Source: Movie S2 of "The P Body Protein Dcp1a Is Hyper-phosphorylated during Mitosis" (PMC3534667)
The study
The authors use live imaging and biochemistry in human U2OS cells to study processing bodies (P bodies, PBs), cytoplasmic mRNA-protein structures without a membrane that are involved in mRNA decay and storage, and the P body protein Dcp1a during the cell cycle.

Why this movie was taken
To follow P bodies in living cells whose cell cycle phase can be read out. U2OS cells stably expressing GFP-Dcp1a (P body marker, cytoplasmic) were transiently co-transfected with two nuclear Fucci markers, so not every cell need carry them: mCherry-Cdt1 (red, high in G1) and AmCyan1-Geminin (high in S/G2; looks green here because of the filter used). Three panels: left, GFP-Dcp1a with AmCyan1-Geminin; middle, mCherry-Cdt1; right, merge. Wide-field fluorescence, 4 Z planes 2 µm apart per time point, shown as maximum projections. One frame every 15 min for about 15 h; the printed clock runs from 0 to 885 min. No scale bar is visible.

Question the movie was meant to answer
Does the number of P bodies in a cell change with cell cycle phase, and if so, how and when?

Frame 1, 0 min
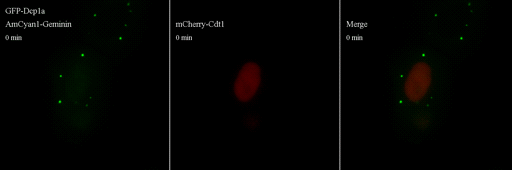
P bodies are membraneless assemblies of untranslated mRNA with decapping and repression factors. Dcp1a, a cofactor of the decapping enzyme Dcp2, exchanges between them and the cytosol, so GFP-Dcp1a reports both the foci and a dilute pool. The Fucci markers report phase through proteolysis. From other work, SCF-Skp2 destroys the original Cdt1 probe once S phase begins, while APC/C-Cdh1 keeps Geminin low from late mitosis through G1 [PMC10958192]. The experiment asks whether a cell gains or loses P bodies as it passes through these states.

The central cell cannot be phased from Cdt1 alone. Its nucleus is filled with mCherry-Cdt1, as in G1, but its Geminin-channel signal is also about 1.7 times that of the cytoplasm beside it. GFP-Dcp1a alone leaves nuclei darker than cytoplasm in the paper's Movie S1, so this excess is probably weak Geminin, or bleed-through. Late G1, or S phase with Cdt1 escaping degradation, both fit. Roughly three bright and a few dim P bodies lie around this nucleus, so the starting number is low. Just below it lies a smaller patch with weak signal in both channels. One Dcp1a haze outline encloses nucleus and patch, so a separate neighbour is not obvious, and its identity is open. A further cell, up and to the side, has several P bodies but no detectable Cdt1; without evidence that it was transfected, its phase cannot be read.

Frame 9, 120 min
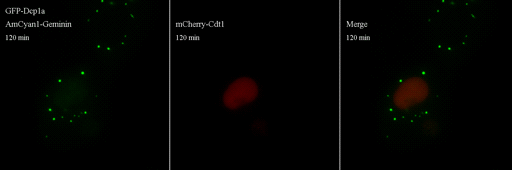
The central cell is gaining P bodies while its nuclear Cdt1 stays high, so the rise begins without any visible Cdt1 loss. Its nucleus turns and becomes slightly dented; mCherry-Cdt1 holds level and the nuclear Geminin-channel signal creeps up by only about a tenth, too little to mark a phase change. Foci increase from about six, three of them dim, to roughly a dozen. The gain is gradual: about seven or eight by 45 min, then more small foci, mostly in the cytoplasm beneath the nucleus.

Bright foci persist alongside the small ones, so simple fragmentation is unlikely to explain the whole gain. More probably, untranslated mRNPs and Dcp1a condense at new sites, or tiny assemblies grow past detection. The upper cell also shows more and brighter foci late on, though it is shifting within the field. A focus change bringing more foci into the sampled planes could therefore contribute, and a link to a particular cell cycle phase is not yet established.

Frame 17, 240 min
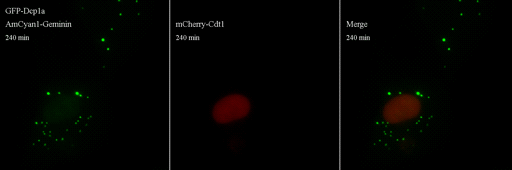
The central cell roughly doubles its P bodies, from about a dozen to between 25 and 30, while its nucleus keeps high mCherry-Cdt1 and its Geminin-channel signal edges up by less than a tenth. P body accumulation therefore goes with only a small marker change. With weak nuclear Geminin present throughout, late G1 or an S phase in which Cdt1 is not cleared both remain possible. The count climbs unevenly, with about 20 by 195 min, and the gain is mostly small foci in the cytoplasm beneath the nucleus.

Several bright foci persist on the opposite side, which fits new small assemblies forming around scarce or newly released untranslated mRNPs. Some larger foci in the lower cytoplasm dim or disappear, however, so splitting may contribute; 15 min steps cannot resolve this. The upper cell shows no matching rise, which argues weakly against a field-wide focus shift, although it is partly out of view.

The weak Cdt1 patch travels with this cell, is much smaller than its nucleus and lies among its foci. A neighbour's nucleus is thus unlikely; a micronucleus or autofluorescent material is possible.

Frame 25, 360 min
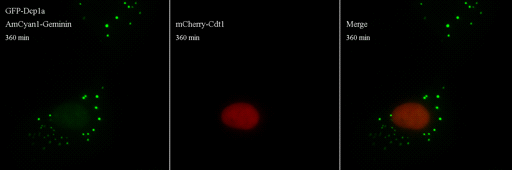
The central cell now accumulates nuclear Geminin while its P body number levels off. It carries roughly 30 foci, at most slightly more than at 240 min. Nuclear Geminin-channel signal climbs by over a quarter and mCherry-Cdt1 by about a third, while the cytoplasmic haze beside the nucleus hardly changes, so brighter illumination is an unlikely cause. Geminin builds up only when APC/C-Cdh1 is low, which points to S phase or later. Cdt1 should then be falling; excess probe from transient transfection may be outrunning SCF-Skp2. Rising expression of both probes, or bleed-through, could add to the parallel gain.

The P body population changes more in distribution than in number. Brighter foci come to lie along the side toward which the nucleus has shifted, while many small, dim ones occupy the opposite cytoplasm. Cell movement probably carries them there, and the dim foci may be small assemblies or lie partly out of focus. The largest foci give way to more even ones, so splitting or Dcp1a exchange remains possible.

The weak Cdt1 patch blurs near the nucleus and is lost by 345 min, leaving its identity open.

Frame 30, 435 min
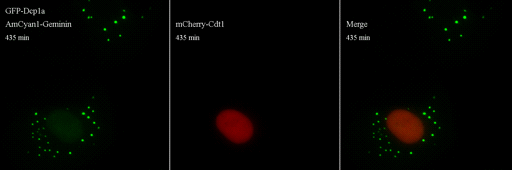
The central cell keeps its P body population at a plateau of about 30 while both Fucci probes stay high and rise slightly, by roughly a tenth each. Its nucleus turns, shifts and grows by about an eighth in projected area. Growth with Geminin retained fits a cell in S phase or G2 better than G1, with Cdt1 probe still escaping full degradation. The plateau in number suggests that P body formation and loss are now roughly balanced.

The foci are still being remodelled. The small, dim P bodies crowded beneath the nucleus spread out and several become brighter by 420–435 min. They may be growing by recruiting Dcp1a and mRNPs, or moving into better focus as the cell shifts. On the opposite side, foci are fewer at 375 min and then more numerous again; fusion followed by splitting is possible, but 15 min sampling and focus prevent a firm choice. The upper cell shows no sustained gain in its visible part.

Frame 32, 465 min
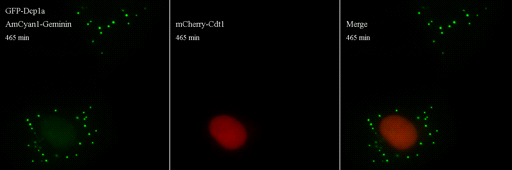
The central cell stays on its plateau, with roughly 30 P bodies in a ring around the nucleus and both Fucci probes high. Nuclear mCherry-Cdt1 and Geminin-channel signals hardly change over this half hour. Because Geminin has settled well above its starting level, the cell most probably remains in S phase or G2, despite the Cdt1.

Within that steady number, the P bodies become more uniform. The brightest foci, on the side of the cell away from the many-foci cytoplasm, give way by 450 min to smaller, dimmer ones, while several foci at the opposite edge brighten by 465 min. Splitting, or Dcp1a and mRNPs redistributing between assemblies, could do this without a net gain.

The upper cell's brightest P body also shrinks, and dim foci appear at its near edge, raising its visible count from about 10 to 14. Because this unphased cell changes similarly, a shared focus shift may contribute, and cell movement may be bringing some foci into view.

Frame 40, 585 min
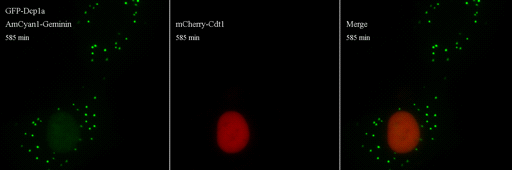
The central cell keeps its plateau of about 30 P bodies while its markers move further from G1. Nuclear Geminin-channel signal rises by about a tenth and mCherry-Cdt1 by slightly more, and the nucleus enlarges by about 15% in projected area, as expected of a cell progressing through S phase or G2. P body number does not follow the Geminin level at this stage. The nucleus turns upright, mostly after 540 min, while P bodies cluster more on the flank facing the upper cell. Cell movement or cytoskeletal rearrangement probably carries the foci there. Two foci brighten around 525 min without a lasting change in count, consistent with continued exchange or brief clustering, though focus could contribute.

The upper cell gains visible foci, from about 15 to 25. Movement into view explains only part of this, since its visible area grows by about a third and its foci by about two thirds; new P body formation is likely, with focus a caveat. Its foci now outline a dark nuclear region without detectable Cdt1 or Geminin, and it may carry neither probe. That darkness makes out-of-focus GFP-Dcp1a a less likely source of the central nucleus's signal; Geminin fits better, with bleed-through not excluded. A very faint Cdt1 patch beside the central nucleus may be the earlier one returning, but its identity remains open.

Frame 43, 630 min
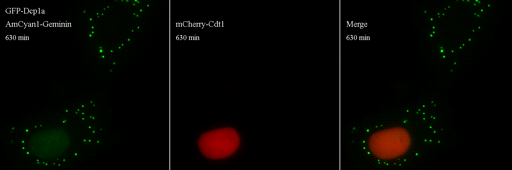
The central cell repositions its nucleus while its P body number holds, at about 30 to 35. The nucleus swings from upright to nearly horizontal, mostly between 600 and 630 min, and moves away from the upper cell. Microtubule motors or actin forces acting on the nuclear envelope drive such rotation in other cells and are plausible here. P bodies on the flank facing the upper cell do not follow; a cytoplasmic gap opens between them and the nucleus, while those on the opposite side now lie close to its edge. Most foci therefore seem not to be tethered to the nuclear surface.

Nuclear Geminin-channel signal reaches its highest level so far, about twice that at the start, and mCherry-Cdt1 rises with it. The cell therefore reads as late S or G2 with undegraded Cdt1, not G1. In the unphased upper cell, a small group of P bodies gives way to one brighter focus by 630 min, through fusion or overlap in projection. The faint Cdt1 patch is almost at background and does not follow the turning nucleus, making a micronucleus attached to it less likely.

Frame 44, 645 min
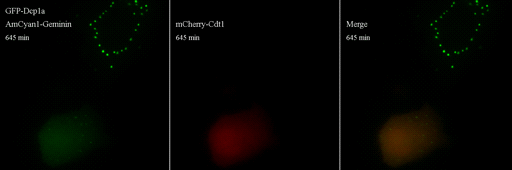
The central cell most likely enters mitosis, losing its nuclear boundary and nearly all its visible P bodies within one 15 min interval. mCherry-Cdt1 no longer fills a sharp nucleus but spreads, dimmer, through the cell body, as expected if the nuclear envelope has opened and the probe is diluted into the cytoplasm. The diffuse signal ends inside the area where P bodies lay on one flank, so the cell is probably also retracting and rounding. The faint Cdt1 patch stays outside the retracted body, so it is not a micronucleus of this cell.

About 30 to 35 foci give way to a few faint specks, and their Dcp1a probably joins the diffuse signal, to which Geminin may also contribute. Mitotic phosphorylation may loosen these assemblies: Dcp1a is reported to be phosphorylated at S315 and S319 in mitosis [PMC13615683]. Loss of new mRNA is another candidate, since blocking transcription also dissolves P bodies [PMC9987799]. The upper cell's P bodies stay sharp, ruling out a field-wide focus loss, though rounding could lift some foci out of the sampled planes. Nuclear rupture in a dying cell remains possible until division is seen.

Mitotic entry fits the earlier slow Geminin rise: the cell had probably reached G2, with overexpressed Cdt1 escaping full degradation.

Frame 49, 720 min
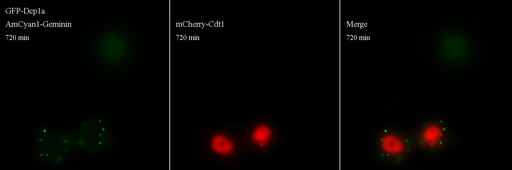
The central cell completes mitosis, which rules out the dying-cell alternative, and its daughters rebuild P bodies as their nuclei reform. It is a rounded cell without visible foci at 660–675 min, and two separate masses by 690 min. Faint foci return by 705 min, before the nuclei are sharp. By 720 min mCherry-Cdt1 is concentrated in two compact nuclei, as expected after envelope reassembly and import, and each daughter has roughly 5–8 P bodies. Mitotic phosphatases probably restore Dcp1a and mRNP interactions, allowing reassembly from the dispersed pool.

The Geminin-channel signal falls relative to Cdt1 around division and is absent from the new nuclei, consistent with APC/C destroying Geminin. The daughters are therefore in early G1, and the mother's late plateau of about 30 belonged to G2. A small Cdt1-positive body beside one daughter nucleus may be a micronucleus.

The upper cell retracts at 690 min, then rounds and loses all its foci by 705 min. It too is probably entering mitosis, its diffuse signal mainly dispersed GFP-Dcp1a.

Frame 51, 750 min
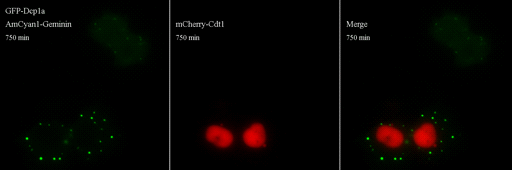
The two daughters keep rebuilding P bodies in early G1, each rising from roughly 5–8 foci to 8–9 by 735 min and 10–12 by 750 min, while several foci brighten. Dispersed Dcp1a and mRNPs are probably condensing at new sites and onto existing assemblies, although flattening could also bring foci into the sampled planes. Their combined total is still below the mother's 30 to 35. A broader, hazier GFP-channel spot lies on the bridge between them, brightest at 735 min; it may be Dcp1a near the midbody rather than a P body. Both nuclei expand, fastest before 735 min, and stay filled with mCherry-Cdt1, consistent with chromatin decondensation and nuclear import. The small Cdt1 body stays beside one nucleus, and by 750 min the other nucleus also has one, so each daughter may carry a micronucleus.

The upper cell also divides, confirming that it was in mitosis: it splits into two focus-free masses by 735 min, which broaden by 750 min and show several faint foci. P body loss at mitotic rounding and return after division therefore occur in both cells, fitting regulated disassembly. As the upper cell shows no detectable Cdt1, the cycle does not depend on high expression of that probe.

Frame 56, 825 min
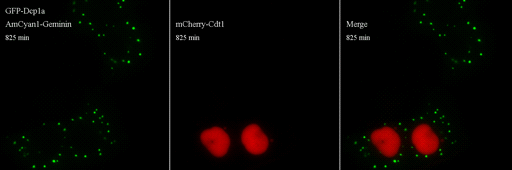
The daughters of both divisions keep rebuilding P bodies in early G1. The upper pair moves fastest at first: by 765 min its diffuse signal drops sharply and eight to eleven brighter foci replace the faint specks. This fits dispersed GFP-Dcp1a condensing with mRNPs, although cell flattening would also thin the haze and refocus foci. Smaller foci then join them, giving about 20–24 in the visible area by 825 min.

In the lower pair, each daughter rises from 10–12 to roughly 16–20 P bodies, mostly by 795 min. Their combined total, in the mid to upper 30s, now matches or slightly exceeds the mother's 30–35, so each cell starts G1 with around half the G2 number.

Both lower nuclei enlarge, mainly before 795 min, and keep high mCherry-Cdt1. They are darker than their cytoplasm in the Geminin channel although their Cdt1 is brighter than the mother's was. That excludes bleed-through and identifies the mother's nuclear signal as Geminin, removed around division by APC/C as expected. Each nucleus keeps a small Cdt1-positive body nearby; micronuclei from missegregated chromatin are plausible.

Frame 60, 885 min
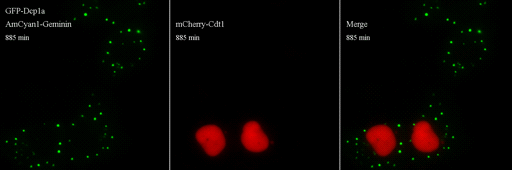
The daughters have settled into a new steady state in early G1. P body number in the lower pair stays between about 30 and 38 combined, or 15–19 each, so rapid reassembly has given way to balanced formation and loss. Individual foci still shift and vary in brightness, including a few prominent ones in the cytoplasm between the nuclei. The upper pair likewise holds about 20–25 visible foci, many ringing one dark nucleus; a focus that blurs and then brightens there may only be moving through the sampled planes.

Both lower nuclei keep high mCherry-Cdt1 without Geminin, as expected in G1. One becomes more indented, probably under cytoskeletal force, and each small Cdt1 body stays beside its nucleus, favouring micronuclei.

These daughters show what Cdt1-high, Geminin-negative G1 looks like, and the mother never looked so: she carried nuclear Geminin from the start. Her early climb, roughly 7–11 h before mitosis, probably fell around S phase entry or in S phase. The clearest cell cycle effect remains mitotic dispersal and early G1 rebuilding, seen in both lineages.

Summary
P bodies form when untranslated mRNPs and decay factors such as Dcp1a condense, and their number reflects the balance of assembly and loss. The central cell begins with about six, reaches 25–30 by 240 min and holds near 30 (up to 35) until mitosis. Its nuclear Geminin signal is weak at the start, creeps up during the P body climb, rises most clearly from 240 to 360 min and doubles by 630 min, while the nucleus grows by half or more. The daughter nuclei, with brighter Cdt1 but no Geminin signal, exclude bleed-through. The mother was therefore probably near or in S phase during the climb and in late S/G2 on the plateau, even though her Cdt1 doubled instead of falling.

By 645 min her nuclear boundary opens and her P bodies nearly all disappear. They are absent at 660–690 min, perhaps because mitotic phosphorylation weakens mRNP interactions. Two masses separate by 690 min, faint foci return by 705 min, and each daughter holds 5–8 at 720 min and roughly 15–20 from 825 to 885 min. The upper cell repeats this sequence about an hour later: rounded and focus-free at 705–720 min, divided by 735 min, and rebuilding from 750 min.

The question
Largely yes for mitosis, less firmly for interphase. The movie clearly shows P body number changing at mitosis: 30–35 just before, almost none at 645–690 min, then return after division (705–825 min). The upper cell confirms this, and because each cell loses its foci while the other's stay visible or are reforming, a field-wide focus loss cannot explain it.

Both cells also gain P bodies before dividing. The central cell climbs from about 6 to 25–30 between 0 and 240 min, with Geminin rising. The upper cell's visible foci go from about 10 to 30 between 435 and 660 min, more than its extra visible area explains. Each central daughter starts G1 with about half the mother's final number. However, the climbs lie at different times before mitosis, Cdt1 never falls, no sharp G1/S transition is visible, and the upper cell cannot be phased by Fucci.

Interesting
1. The early G1 daughters carry 15–20 P bodies each, more than their mother's six at 0 min, when she already had some nuclear Geminin. Phase alone may therefore not set the number; recovery from transfection, imaging stress or focus could explain the early climb. Moderately sure. Test: image untransfected, endogenously tagged cells through two divisions at varied light doses, with full Z stacks.

2. Foci reappear at 705 min, within 15 min of the masses separating and before the daughter nuclei are sharp, so reassembly there need not wait for new nuclear mRNA export. This order is not general: in the paper's Movie S1, a dividing cell's foci return about 100 min after cleavage, some 40 min after its nuclei are visible, and that cell had almost no foci well before rounding. Fairly sure of the order here, unsure of the cause. Test: image every minute with an envelope marker, inhibiting transcription or PP1/PP2A at anaphase, and compare Dcp1a mutants at S315 and S319, reported as mitotic sites [PMC13615683].

3. Cdt1 stays high before division, and each daughter then has a small Cdt1-positive body beside its nucleus. Excess Cdt1 might cause replication stress and missegregation, though aggregates are possible. Low confidence. Test: stain DNA, lamin and γH2AX, and score micronuclei across probe levels.

